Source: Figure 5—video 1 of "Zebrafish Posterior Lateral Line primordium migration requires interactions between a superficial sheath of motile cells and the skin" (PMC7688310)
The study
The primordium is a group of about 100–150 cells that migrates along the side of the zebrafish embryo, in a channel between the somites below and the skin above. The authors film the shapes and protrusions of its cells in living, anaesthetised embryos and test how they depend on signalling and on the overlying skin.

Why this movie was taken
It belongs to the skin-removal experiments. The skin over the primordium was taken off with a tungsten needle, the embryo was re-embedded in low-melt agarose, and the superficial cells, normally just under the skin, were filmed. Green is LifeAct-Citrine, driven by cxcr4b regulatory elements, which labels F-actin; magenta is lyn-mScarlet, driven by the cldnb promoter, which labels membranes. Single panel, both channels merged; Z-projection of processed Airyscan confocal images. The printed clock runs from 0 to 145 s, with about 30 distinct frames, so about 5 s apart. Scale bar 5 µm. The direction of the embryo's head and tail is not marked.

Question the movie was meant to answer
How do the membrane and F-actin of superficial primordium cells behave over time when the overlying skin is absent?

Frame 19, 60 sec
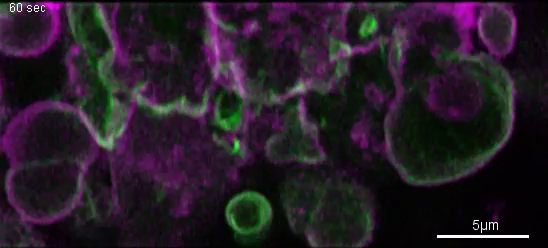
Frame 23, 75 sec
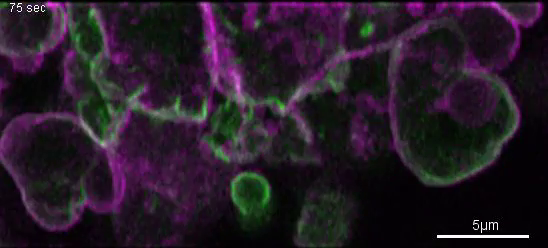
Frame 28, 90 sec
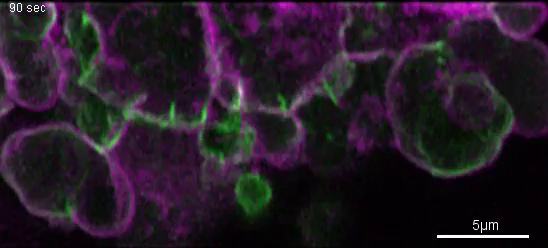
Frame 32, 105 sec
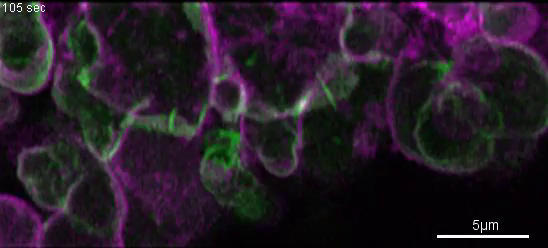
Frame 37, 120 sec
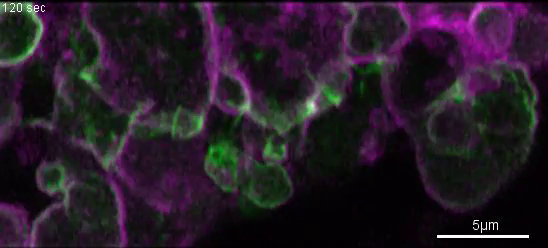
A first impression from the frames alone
Cortex peels off a broad flank and shrinks inward while the membrane stays put, about 20 s before the next bleb bursts. Seen: at 80 s LifeAct and membrane coincide. From 85 s a LifeAct layer lies inside the lower membrane, and by 95-105 s it has drawn into a ring 4-5 µm wide with the membrane outline left nearly in place. A new actin-poor bleb appears only at 105-110 s, still crossed at its base by that layer. Knowledge: in the usual description, membrane detaches and bulges outward at once. Inference: here the cortex moves first and the membrane stays, so fluid must cross the loosened cortex to fill the gap, and the shrinking shell may behave as a contractile, leaky gel that later drives the burst.

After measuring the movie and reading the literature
Actin shell shrinks away from a stationary membrane
In one large bulge on a fish cell whose covering skin was removed, the actin layer under part of the membrane draws inward over about 15 seconds while that part of the membrane stays nearly still, and new actin-poor bulges appear beside it from the same time onward.

The decisive test, single optical slices, cannot be run on this Z-projection, and all evidence comes from one protrusion in one movie. Within that limit, the first reader's main sight is there.

When the skin over the lateral line primordium is removed, superficial cells bleb. The paper gives the usual order: membrane balloons without actin, a cortex forms, the bleb retracts. On the largest protrusion the actin moves first on one flank. At 70-80 s LifeAct and membrane peaks coincide within 0.5 µm on 11 of 11 spokes. They part on 2 at 85-90 s, 3 at 95 s, 4 at 100 s and 5 at 105 s. The same measure in a quiet phase of the same protrusion gives 0-2 of 11. On the 145° spoke the line begins to split at 80 s; the actin layer settles at about 1.9-2.0 µm while the membrane remains near 2.8 µm. Duplicates, bleaching and saturation do not explain it. A second episode at 0-10 s shows actin moving in 1 µm while membrane shifts 0.05 µm, but its start is not captured and two membrane lines are already present.

Two parts of the claim fail. The lower and right membrane mostly retracts with its cortex. And no quiet 20 s precedes the next bleb: a right bleb fills from 80 s, a lower-right bulge appears at 95 s, and only the bottom bleb waits until 110 s. The shrinking shell accompanies nearby blebbing; it is not a clean prelude.

Is the ring bare cortex or another lobe's outline? Its membrane-to-actin contrast, 0.5-0.84, lies between actin-only strands (0.3-0.5) and true outlines (1.4-1.9). Sector-by-sector separation from a single line, and the smooth run of the left outline into the bottom bleb, favour delamination. The ring's excess membrane signal, the second episode's double membrane and the later dark balloon favour overlapping lobes. I give about 60% to delamination and 33% to lobes.

The contractile, leaky gel is untested: no myosin, linker or volume was measured. Cytoplasm-like brightness in the gap could come from other depths.

Figures 5, 6 and 7, the two supplement pictures opened and the passages read do not report it. Detachment, old-cortex scars and contractile-gel models are established; one model starts blebs by global cortex contraction, and a 1998 title already names cortical actin detachment. This is one well-timed in vivo case of a known kind.

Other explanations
1. Two overlapping lobes at different depths, one retracting inside the other's outline (about 33%). For: Z-projection; ring's intermediate membrane signal; membrane-labelled sphere about 2 µm wide inside the ring; two membrane lines in episode 2; later dark balloon. Against: two lobes would have to coincide along the flank at 70-80 s and then part while joined below; ring membrane contrast is well below any true outline.
2. A bleb inflating outward around a fixed old cortex (about 5% for the left flank). Against: the left membrane moves out by at most 0.3 µm while the actin layer sits 0.7-1.4 µm inside. It is right for the bottom bleb at 110-115 s and for the strand in frames 8-11.
3. Artefact of duplicates, bleaching, saturation or channel shift (about 2%). A check excludes the first three; a fixed shift cannot split one line.

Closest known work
Nearest opened: PMC9037949, Dictyostelium. Same: membrane detaches from cortex, old cortex stays as a scar, cortex changes before the bulge. Differs: small gaps and rupture, no micron-scale sheet moving in under a still membrane.
PMC12139798 (opened): liposomes; blebs begin by cortex detachment or rupture. Differs: reconstituted, local.
PMC4632591 (opened): model with blebs from global cortex contraction; retraction can trigger the next bleb. Differs: theory, 10-20 nm steps. Its reference list has Keller & Eggli 1998, whose title ties compartmentalization and restriction rings in blebbing Walker cells to 'detachment of cortical actin from the plasma membrane'; not read, possibly the true nearest precedent.
PMC3989058 (opened): review; detachment and rupture both accepted, poroelastic contractile-gel model exists.
PMC6391022 (opened): zebrafish germ cells; detachment, cytoplasmic inflow, distant retraction.
PMC2242777: tried, not in the collection.
Left as new: only the in vivo timing and size, 0.7-1.4 µm separation under a nearly still membrane, in one protrusion.

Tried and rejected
Duplicates, saturation, bleaching excluded. 'Membrane stays put' all round rejected. A quiet 20 s before any bleb rejected. Gap brightness not decisive. Membrane-ratio test of the two-lobe rival intermediate; green spikes too weak to use, so strands were the reference. Left-bleb control noisy, not used. The right-area measure saturates its box, so lumen intensity was used. A few spokes in checks jump to neighbouring outlines (one of 11 at 65 s; some at 110 s and in the quiet phase); the 110 s count is therefore not relied on, and at 15 s in episode 2 the count includes the new bleb.

